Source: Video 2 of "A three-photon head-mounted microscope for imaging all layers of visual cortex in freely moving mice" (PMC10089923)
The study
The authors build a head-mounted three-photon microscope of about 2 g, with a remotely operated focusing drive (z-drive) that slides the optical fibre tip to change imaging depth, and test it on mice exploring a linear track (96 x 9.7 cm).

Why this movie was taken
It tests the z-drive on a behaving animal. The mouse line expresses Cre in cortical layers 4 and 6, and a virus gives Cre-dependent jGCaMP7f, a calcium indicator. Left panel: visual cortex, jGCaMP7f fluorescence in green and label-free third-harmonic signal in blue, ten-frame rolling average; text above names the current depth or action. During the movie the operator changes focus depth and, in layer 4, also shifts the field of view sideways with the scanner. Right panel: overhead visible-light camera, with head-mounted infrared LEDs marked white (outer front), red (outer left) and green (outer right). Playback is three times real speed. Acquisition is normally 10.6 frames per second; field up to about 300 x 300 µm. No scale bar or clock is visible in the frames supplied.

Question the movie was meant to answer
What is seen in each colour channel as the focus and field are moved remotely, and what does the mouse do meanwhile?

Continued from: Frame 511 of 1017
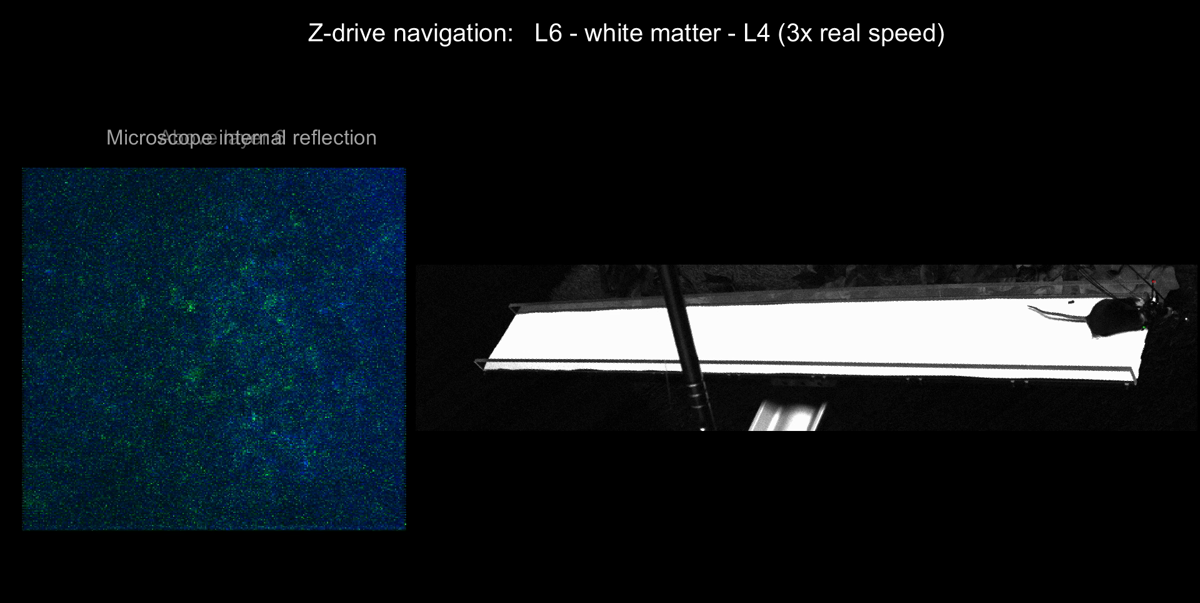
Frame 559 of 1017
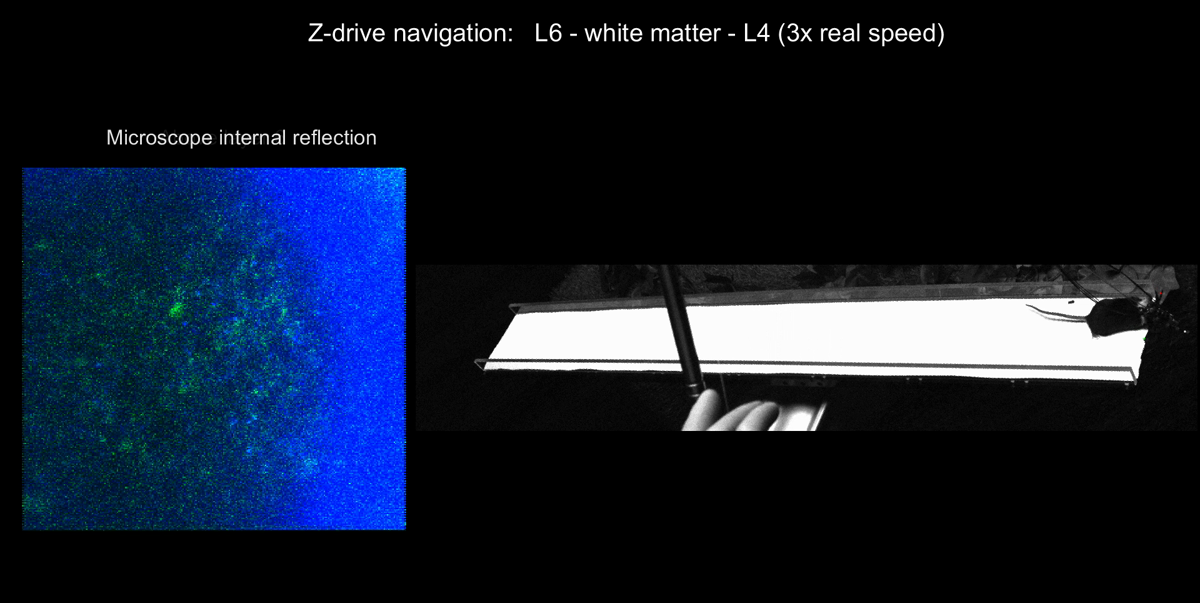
The tissue in focus, now captioned "Above layer 6", contains few clear jGCaMP7f somata, which supports the reading that the plane has left the dense layer 6 population. The weak, granular signal between them is still probably dendrites rising from layer 6, whose branches typically reach toward layer 4 (PMC13113768), plus out-of-focus light.

The soma that appeared below the centre strengthens as the first reflection clears, holds through the middle of the interval, then fades. Another compact soma nearer the centre grows slowly and is brightest by the end, and a soma-sized patch farther out also strengthens. Third-harmonic specks, perhaps short myelinated axon segments, keep their places at first but are gradually replaced as these somata exchange. Myelin does not follow firing, so the plane is probably creeping onward, and the exchange is weak evidence for calcium transients. The internal reflection returns slowly from one corner, then rapidly floods that side, so the strong signal there is not myelin.

A person's hand reaches over the middle of the track and withdraws. The mouse keeps its body at the end corner with no obvious reaction. The later soma had begun to brighten before the hand appeared, so its onset cannot be a response to it.

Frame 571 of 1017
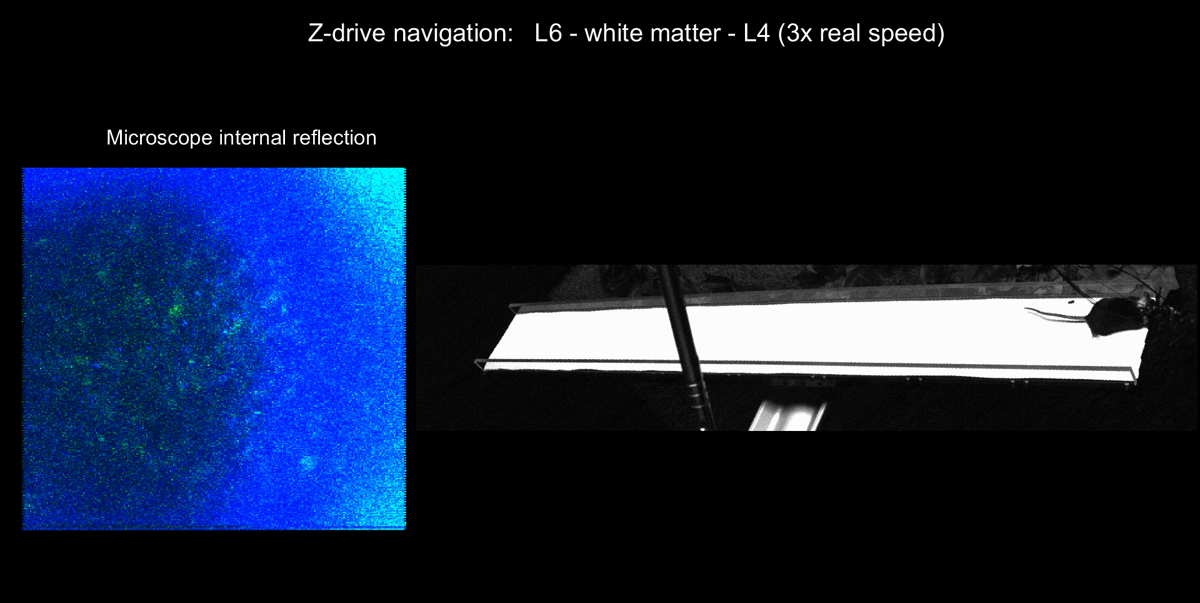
The focal plane is probably still creeping through the tissue above layer 6. The jGCaMP7f patch of the soma near the centre shrinks and loses about a third of its brightness above background. Over the same time a soma-sized patch near the edge of the field roughly doubles above its surroundings; it lies under the advancing reflection, but the jGCaMP7f background there rises little, so the gain is real. One neuron could be clearing calcium while another fires. However, the third-harmonic specks between them are also partly replaced, which firing cannot do, so moving focus explains more. The averaging window spans most of this interval, so no decay rate can be read.

Between the two, a short elongated patch, bright in both channels, changes little. It could be a small soma or a piece of neurite, and I do not count it as firing.

The hand withdraws, returns briefly and leaves again, and the tether swings across the mouse. The animal keeps its body at the corner, with no visible startle.

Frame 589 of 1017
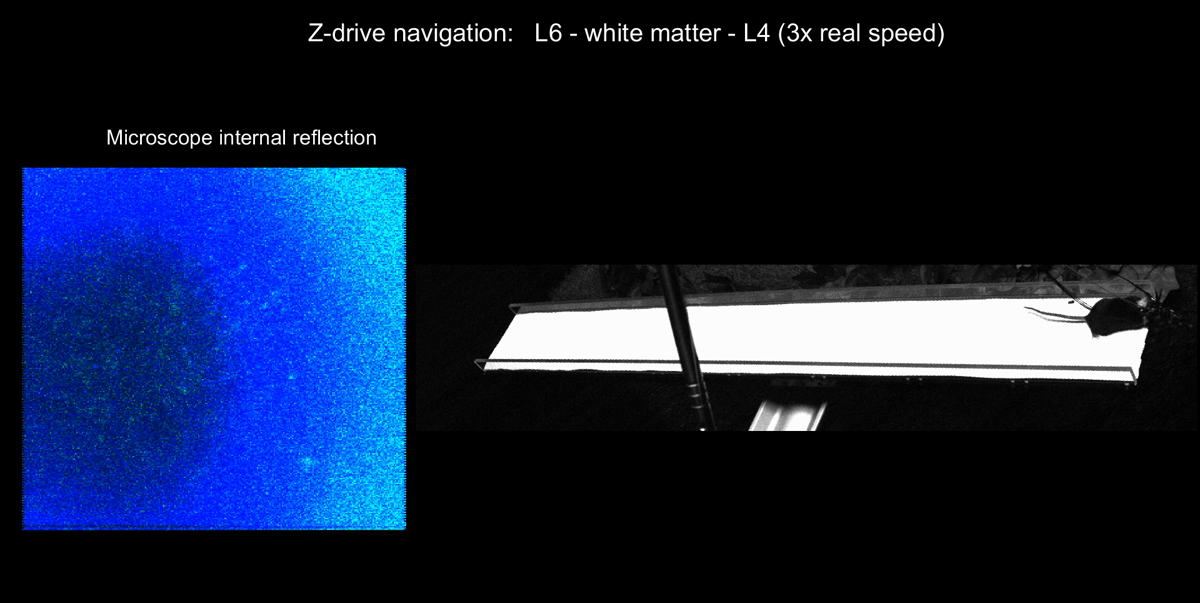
The cells above layer 6 are slipping out of the focal plane one after another rather than falling silent together. The neuron near the centre loses most of its jGCaMP7f signal early and then lingers as a faint patch, while the granular, dendrite-like signal around it weakens too. The soma-sized patch near the edge of the field dims only modestly and stays clear under the reflection, so a general loss of light is not the whole explanation.

The elongated patch beside the centre and the third-harmonic specks nearby stay in place at first and then nearly vanish by the end. Myelin does not follow neuronal firing, so their loss favours a focus shift, although the rising internal reflection also cuts third-harmonic contrast. Because the elongated patch fades without moving as the reflection advances over it, it was probably a real cell or neurite. A tiny spot farther under the reflection becomes clearer and may be new tissue coming into focus; its identity is unclear.

The mouse keeps its body at the corner, with only slight movement around the head and tether.

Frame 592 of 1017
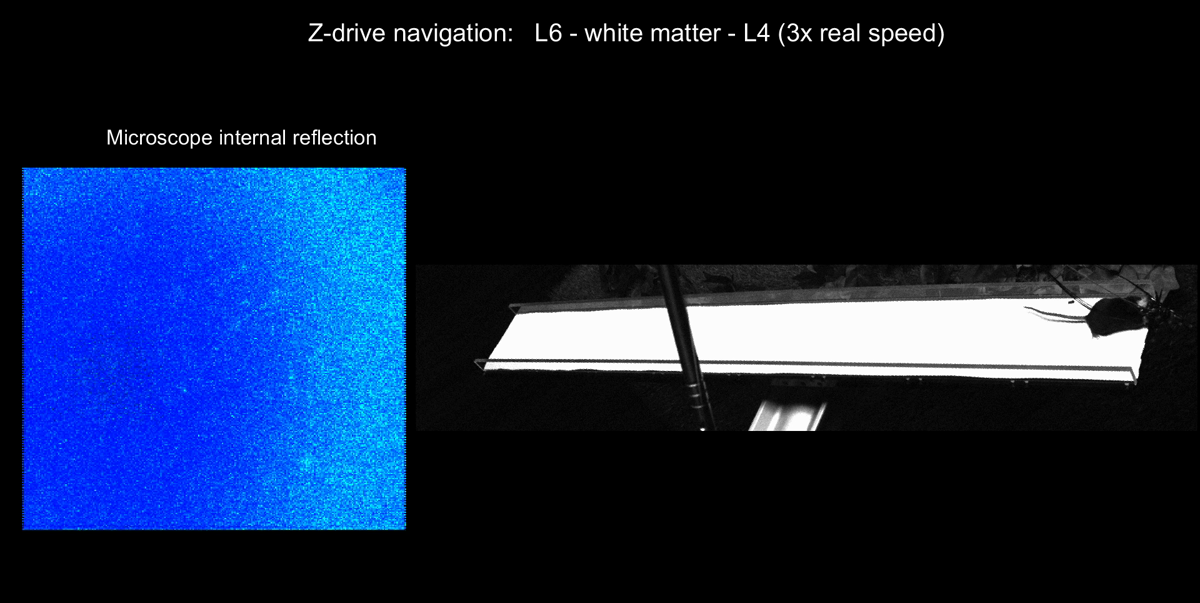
The neurons above layer 6 are being hidden by the microscope's internal reflection, with no sign that they change their activity. The last readable region, where weak granular jGCaMP7f signal probably came from dendrites and out-of-focus light, shrinks quickly from its edges and is almost gone by the end. Neither calcium nor myelin can be read there, and silencing of neurons would not raise the third-harmonic channel.

The soma-sized jGCaMP7f patch near the edge of the field is still visible through the glare at its old place. Two tiny spots, one near the centre and one farther under the glare, also keep their positions; they are smaller than somata, so they may be bits of neurite or myelinated axon, though a fixed feature of the optics is possible. These stable features suggest that the plane shifts little within this short interval. The rolling average could still hide a brief shift.

The mouse keeps its body and tail still at the end corner.

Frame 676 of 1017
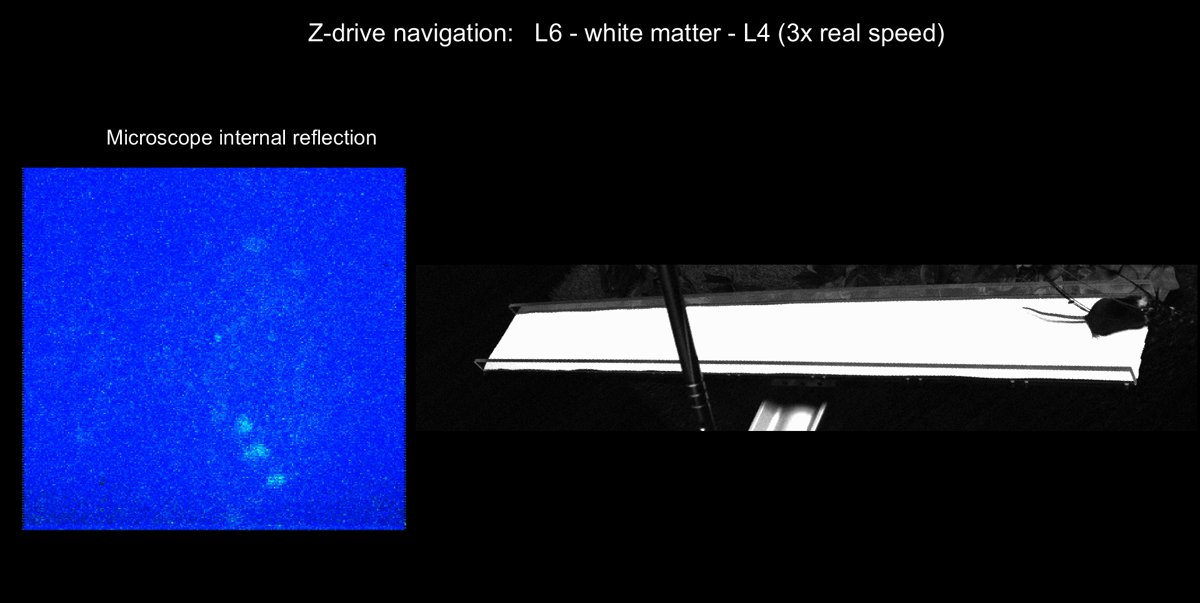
The focal plane is probably rising out of the sparse tissue above layer 6 into a new group of labelled neurons, possibly the lower edge of layer 4. The last cell and the tiny spots from before are lost as the reflection redistributes. When glare in the jGCaMP7f channel dips, two well-separated somata come into view. One, across the field, soon fades; the other, below the field centre, keeps strengthening as the background climbs again and is joined by several close neighbours, so these cells are not simply being unmasked. The later fall in background does help their contrast, and a fainter patch appears farther away.

Within the cluster, the first soma fades while its neighbours become the brightest, all at fixed positions. Separate calcium transients could do this, but a plane passing through somata at slightly different depths fits the whole succession. The layer remains unconfirmed, because the caption still names only the reflection, which also prevents any reading of myelin. The mouse stays at the end corner with only small shifts of its body and tail.

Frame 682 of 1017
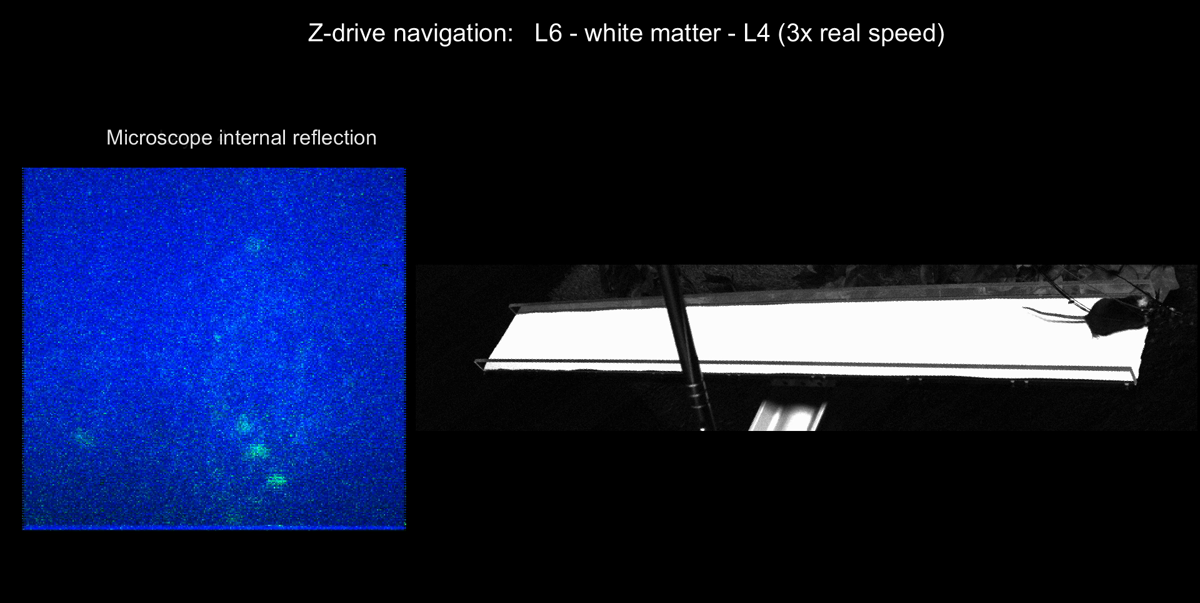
The focal plane begins another small step within the group of labelled neurons, possibly at the lower edge of layer 4, as the internal reflection starts to drain away. The isolated soma to one side of the cluster was barely visible; its jGCaMP7f signal above background now roughly doubles while the background around it stays flat, so unmasking cannot explain it. Over the same moments the uppermost clustered cell starts to fade and the one beside it brightens, while the lowest cell and the fainter one across the field change little. All keep their positions.

A calcium transient in the isolated neuron is possible, but opposite changes starting together in several cells fit a slight change of depth better, and the rolling average stretches any sudden step.

The remaining third-harmonic haze is still featureless, so it says nothing about myelin. The mouse stays almost motionless at the end corner, which offers no movement to explain the brighter cell.

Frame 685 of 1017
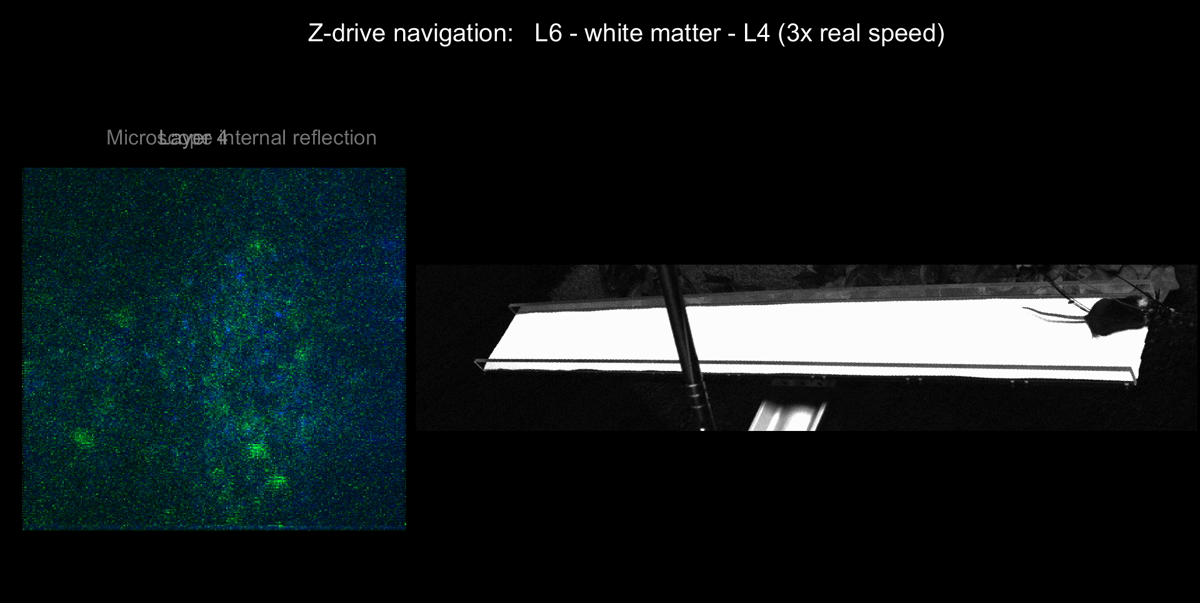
The labelled neurons in focus now probably belong to layer 4: the incoming caption reads "Layer 4", which supports my earlier guess about this group. The focal plane seems to have taken a small step as the reflection dropped away, mostly at once. Weaker soma-sized jGCaMP7f patches appear on either side of the field centre and gain signal while the background around them barely changes, and the isolated cell keeps brightening. Meanwhile the uppermost clustered soma fades strongly and the lowest weakens. Several cells changing together in opposite directions, at fixed positions, fit a change of depth better than firing or unmasking. The granular signal between cells is probably layer 4 dendrites, plus branches of layer 6 cells ending here and out-of-focus light.

One clustered soma and the cell across the field stay nearly steady, so the step is small compared with a soma, though a calcium change in any single cell cannot be excluded.

Tiny, fixed third-harmonic specks emerge, perhaps short myelinated axon segments; no white-matter bundles appear. The mouse stays still at the corner.

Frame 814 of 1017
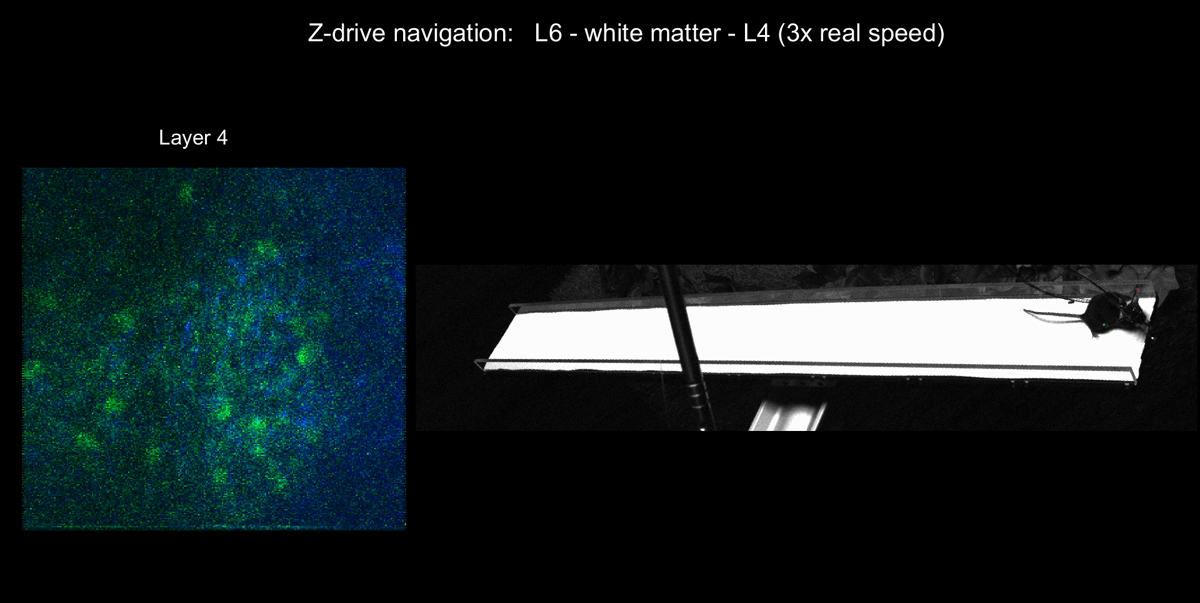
A stable population of layer 4 neurons now sits in the focal plane, with many more jGCaMP7f somata than in the sparse tissue above layer 6, as Cre expression in layers 4 and 6 predicts. The cells keep their places for most of the interval, so no sideways field shift has happened yet. Early on, several brighten while one formerly bright clustered soma weakens, probably the end of the last focus change.

Later, one soma above the field centre brightens by about half and relaxes over roughly four seconds of real time, and one farther out does the same about two seconds after it, while most neighbours and the third-harmonic specks between them stay steady. Separate calcium transients after spiking fit best. At the end the whole pattern slides by a few micrometres, and some somata and specks weaken slightly, probably because the brain moves a little under the microscope.

The first soma was already rising before the mouse lifted its head at the corner. The second brightens during small head movements, which continue until the animal turns its head and forebody toward the open side at the end. These coincidences cannot show whether movement or vision drives either cell.

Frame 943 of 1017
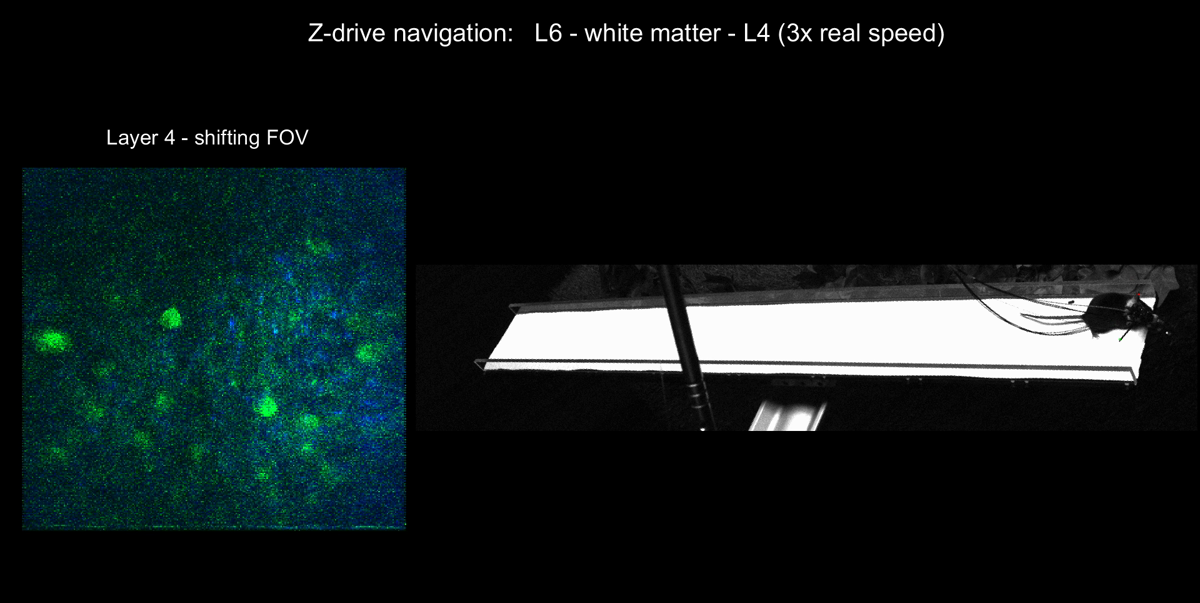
Two layer 4 neurons probably fire strongly, one before the field moves and the other during the move. The first soma is modest at the start, then rises to about two and a half times its resting signal while its neighbours stay steady and all keep their places, so a calcium transient fits better than a focus change. It stays above half of that rise for roughly five seconds of real time, longer than jGCaMP7f should outlast a single burst, so firing is probably repeated. By the end most of the rise is gone, although the cell is still brighter than at rest.

The operator then shifts the field sideways by about an eighth of its width. Somata smear along the direction of travel, and sharp cells and third-harmonic specks reappear displaced together with their arrangement largely kept. That means the same tissue at nearly the same depth, with the specks probably myelinated axons. A second neuron, below the field centre, brightens as the shift begins and keeps rising while most nearby cells change less. Another bright soma has entered at the trailing edge, and its earlier activity is unknown.

The mouse draws its head partly back from the open side at about the time the first brightening begins, holds still through its peak, then swings its head toward the back corner as the shift and the second brightening start. One coincidence each cannot establish a link.

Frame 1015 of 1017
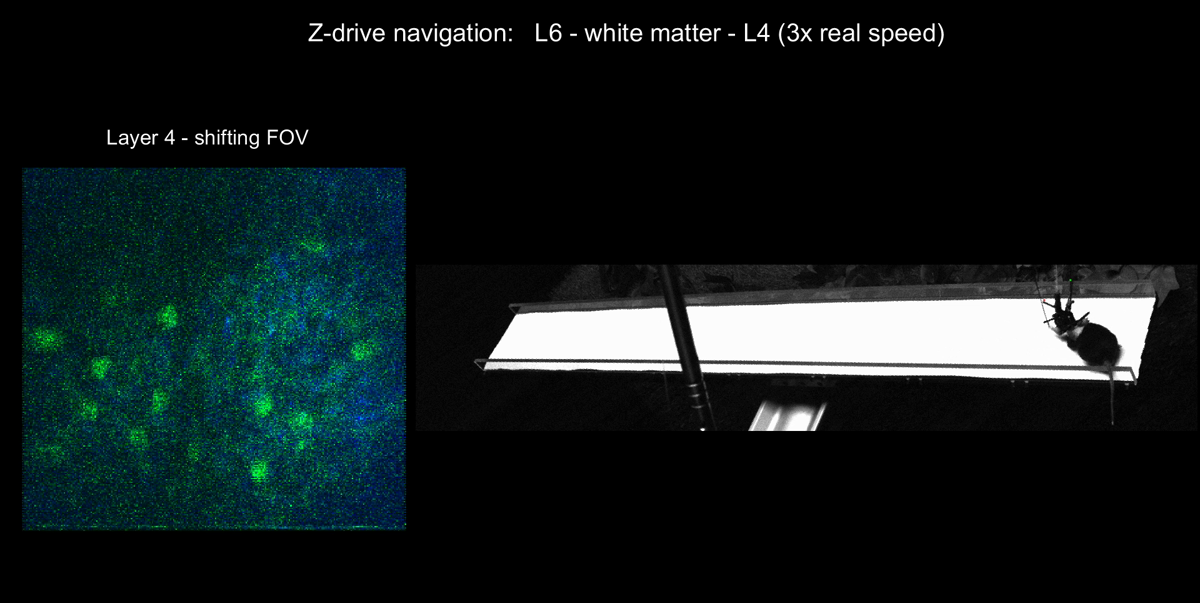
The same layer 4 neurons stay in view after the field shift, but their jGCaMP7f brightness evens out. The neuron below the field centre, which had outshone its neighbours, stays bright through about half the interval and then loses roughly half of its extra signal; two other bright somata also fade. Meanwhile a cell that was barely detectable strengthens into a clear soma, and another near the lower edge gains brightness. Calcium falling in some neurons and rising in others could produce this.

Movement of the tissue contributes too. The somata jump together by several micrometres, keeping their arrangement, and come most of the way back within about two seconds of real time. Several unrelated cells dip in brightness and the third-harmonic specks, probably myelinated axons, blur as this happens. The central neuron's fall begins then, so slight defocus may explain part of it. A transient jump that reverses is more like brain motion under the microscope than scanner drift, and the mouse is stretching over the corner with its tether swinging at that time.

The mouse explores the end corner until late, then turns quickly, its head toward the back wall and its tail over the open side. Most brightness changes precede that turn. The neurons remain resolved after it, so behaviour and layer 4 imaging coexist, but no link between them is shown.

